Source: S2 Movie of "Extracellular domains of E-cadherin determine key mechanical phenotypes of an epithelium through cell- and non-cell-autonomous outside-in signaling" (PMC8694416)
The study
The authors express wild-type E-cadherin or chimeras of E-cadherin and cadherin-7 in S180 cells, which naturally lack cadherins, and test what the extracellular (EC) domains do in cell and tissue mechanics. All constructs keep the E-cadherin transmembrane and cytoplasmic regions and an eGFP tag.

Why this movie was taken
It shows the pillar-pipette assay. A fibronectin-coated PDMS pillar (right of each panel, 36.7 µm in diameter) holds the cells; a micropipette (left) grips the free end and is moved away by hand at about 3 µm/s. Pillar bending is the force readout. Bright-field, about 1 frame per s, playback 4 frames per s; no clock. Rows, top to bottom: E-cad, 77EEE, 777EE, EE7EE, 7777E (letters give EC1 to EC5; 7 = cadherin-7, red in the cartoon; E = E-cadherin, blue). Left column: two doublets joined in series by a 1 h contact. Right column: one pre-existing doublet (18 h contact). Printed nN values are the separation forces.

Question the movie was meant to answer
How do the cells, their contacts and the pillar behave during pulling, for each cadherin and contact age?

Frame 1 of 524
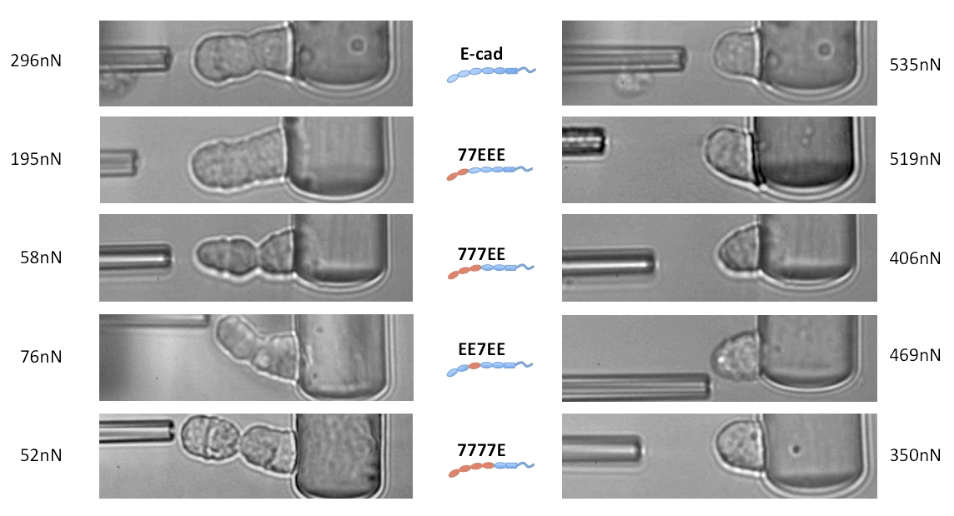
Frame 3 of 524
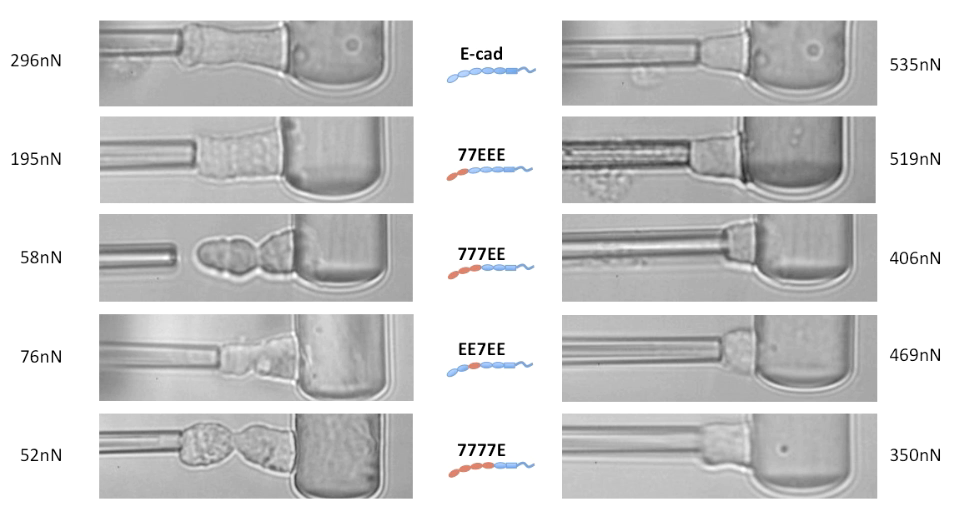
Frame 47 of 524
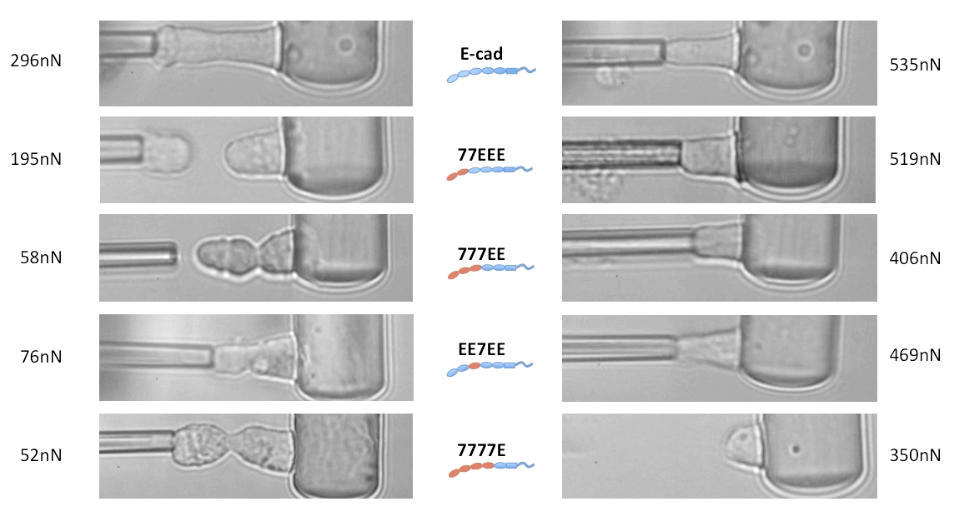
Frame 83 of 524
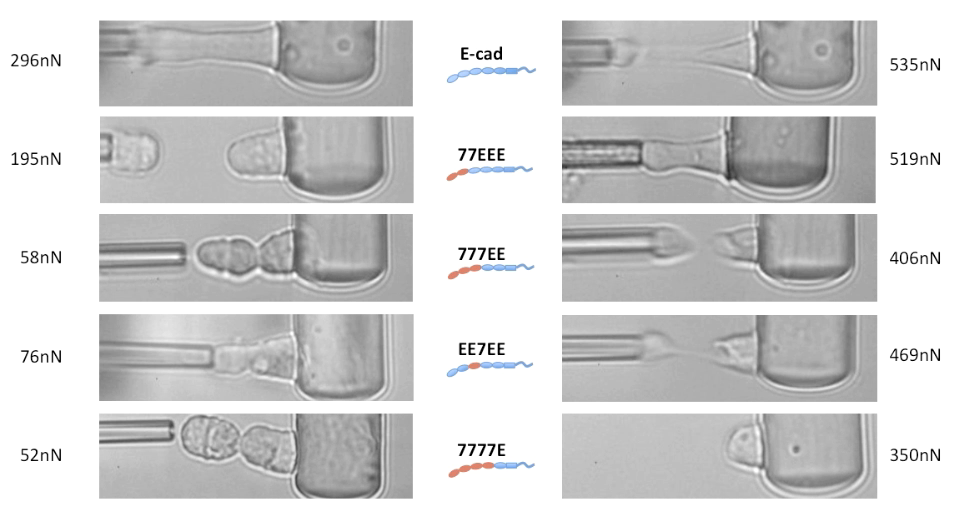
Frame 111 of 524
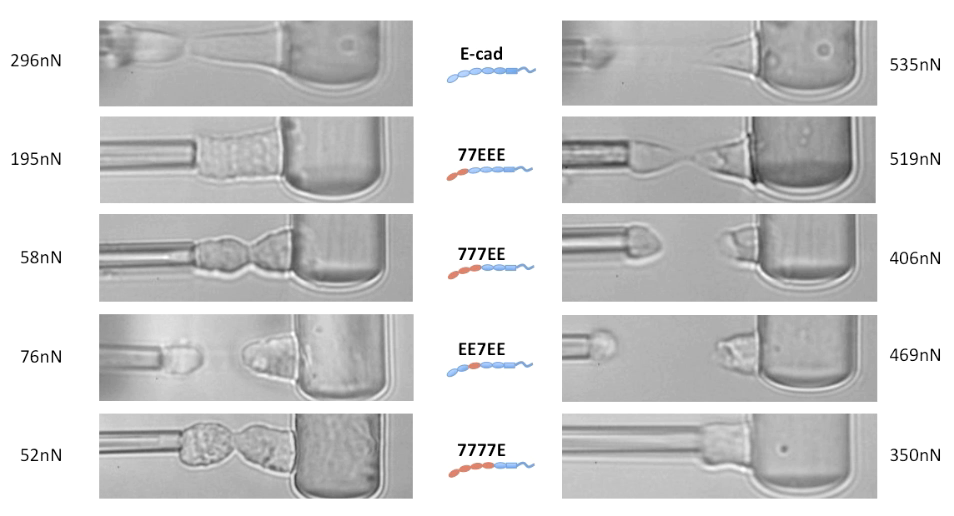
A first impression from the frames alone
The three constructs with cadherin-7 EC3 gain about sixfold to sevenfold in strength with time; the two with E-cadherin EC3 gain about twofold to threefold. Printed forces give 18 h/1 h ratios of about 7.0 (777EE), 6.2 (EE7EE) and 6.7 (7777E), against 1.8 (E-cad) and 2.7 (77EEE). The grouping follows EC3 identity, not the EC1-2 adhesive tip: EE7EE keeps E-cadherin EC1-2 yet is nearly as weak at 1 h as 7777E. Classical models place trans binding specificity mainly in EC1-2, so a mid-ectodomain effect on the rate of strengthening suggests a role in cis clustering, ectodomain shape or contact expansion (inference). Caveats: one trial per condition, the 18 h contact is a pre-existing doublet and not an aged version of the 1 h chain, and expression may differ, especially for 7777E.

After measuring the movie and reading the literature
Swapping cadherin's third domain delays strong cell adhesion
Cells whose E-cadherin carries the third domain of cadherin-7 stick very weakly after one hour and reach about half of normal strength overnight; the paper already reports this, and the striking "fold gain" mostly reflects the weak start.

No test here can show that EC3 sets the rate of strengthening: there are two contact ages, no matched expression and no reciprocal swap. The two checks I could run, absolute gain and gain per contact area, both came out against it.

Cells that normally lack cadherins were given E-cadherin or versions with parts of cadherin-7, and pairs were pulled apart after 1 h or about 18 h of contact. The reader noted that the constructs with cadherin-7's third extracellular domain (EC3) gain far more strength, as a ratio.

The observation is real. In 3 of 3 such constructs the ratio exceeds both E-cadherin-EC3 constructs: printed forces give 7.0, 6.2 and 6.7 against 1.8 and 2.7. Pillar travel, measured in all 10 panels, follows the printed forces (r = 0.996) and gives 6.8, 8.1 and 7.7 against 1.85 and 2.69. Each panel is one trial, a few stills looped. The paper's means, from 14-15 pairs per group, keep the grouping but soften it: 7.0, 5.3 and 4.9 against 1.7 and 2.7.

The interpretation is half right. EE7EE, the only single-domain swap, is about sixfold weaker than E-cadherin at 1 h and twofold weaker at 18 h, though it is not poorly expressed. So the adhesive tip alone does not set strength. 7777E supports this less, as its signal is low. One dispase sheet each of 777EE and EE7EE loses cohesion.

A large ratio is not special strengthening. All five lines gain 227 to 380 nN on average, with no EC3 grouping. Without E-cadherin EC3 the 1 h contact is smaller, while all reach about 7 um radius by 18 h. Per contact area the ratios become 1.1, 2.0, 2.9, 1.7 and 0.9. The 18 h doublets were also selected for large bright junctions and pulled after the 1 h test, so the columns are not two ages of one contact. Cis clustering is untested.

The source paper reports the result directly: its section heading, Fig 2, Table 1 and model give EC3 half of mature force and a role with EC1-2 in fast maturation. It also suggests EC3 cis clustering. The nearest other paper that I opened cites EC3 deletion abolishing a second binding stage within seconds.

Verdict: confirmed, already in the source paper. The one leftover, higher area-normalised gain in the three high-tension lines, is post hoc on five means and depends on the normalisation; I give it 8%. Force and radius on the same doublets, at several ages and matched expression, would settle it.

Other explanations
1. Contact expansion alone. For: 1 h radii are smaller in 3 of 3 cad-7-EC3 lines, equal at 18 h. Against: force per area at 1 h still low in 777EE and EE7EE. About 15% as whole cause, likely as part; for 7777E it could account for the extra fold gain.
2. Expression. For: 7777E GFP peaks only slightly above untransfected control, and its junctional signal is about 0.4 of E-cad. Against: 777EE and EE7EE express more than E-cad yet are weaker. About 5% in general, about 40% as a contributor to 7777E.
3. Different objects. 18 h doublets were chosen for bright junctions and large radius, and Methods say they were pulled after the 1 h test, so preloaded by construct-dependent forces. This may equalise 18 h radii and bias the ratio. About 35% as a contributor; not testable here.
4. Interface defect: EE7EE and 777EE share a 7EC3/EEC4 junction. Against: models suggest intact calcium sites. 7777E lacks that junction but is confounded. No reciprocal swap exists. About 15%.
5. Label or display artefact: pillar travel agrees with labels in 10 of 10 panels; below 2%.

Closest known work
PMC8694416 (source, opened): same result from the same assay, n = 14-15 per group; it only lacks the ratios.
PMC4806357 (opened, passages): E-cadherin adhesion has two kinetic stages; cis-interface mutants slow or abolish the second, and it cites earlier work in which deleting EC3 or EC3-5 abolished it. Same: EC3 affects adhesion kinetics beyond EC1 binding. Differs: seconds not hours, binding probability not force, deletions and point mutants not cad-7 swaps.
PMC7505656 (not opened; search opening only): E-cadherin cis interactions on bilayers.
The earlier S180 E-cadherin/cadherin-7 dual-pipette work cited by the source (refs 6, 26) was not found by my searches and not read.
Left as new: nothing beyond simple ratios of published means.

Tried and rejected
Label error: rejected, bending and labels agree. First pixel measurement clipped the EE7EE 18 h peak; repeated with a wider range (a check returned no output). Force time course within a pull: not usable, looped stills. Per-trial contact area: 1 h necks are visible (narrowest in 7777E, by eye) but the 18 h contact plane is unclear, so group radii were used. Grouping by EC3 in absolute gain and per contact area: does not hold. Literature searches: checks.

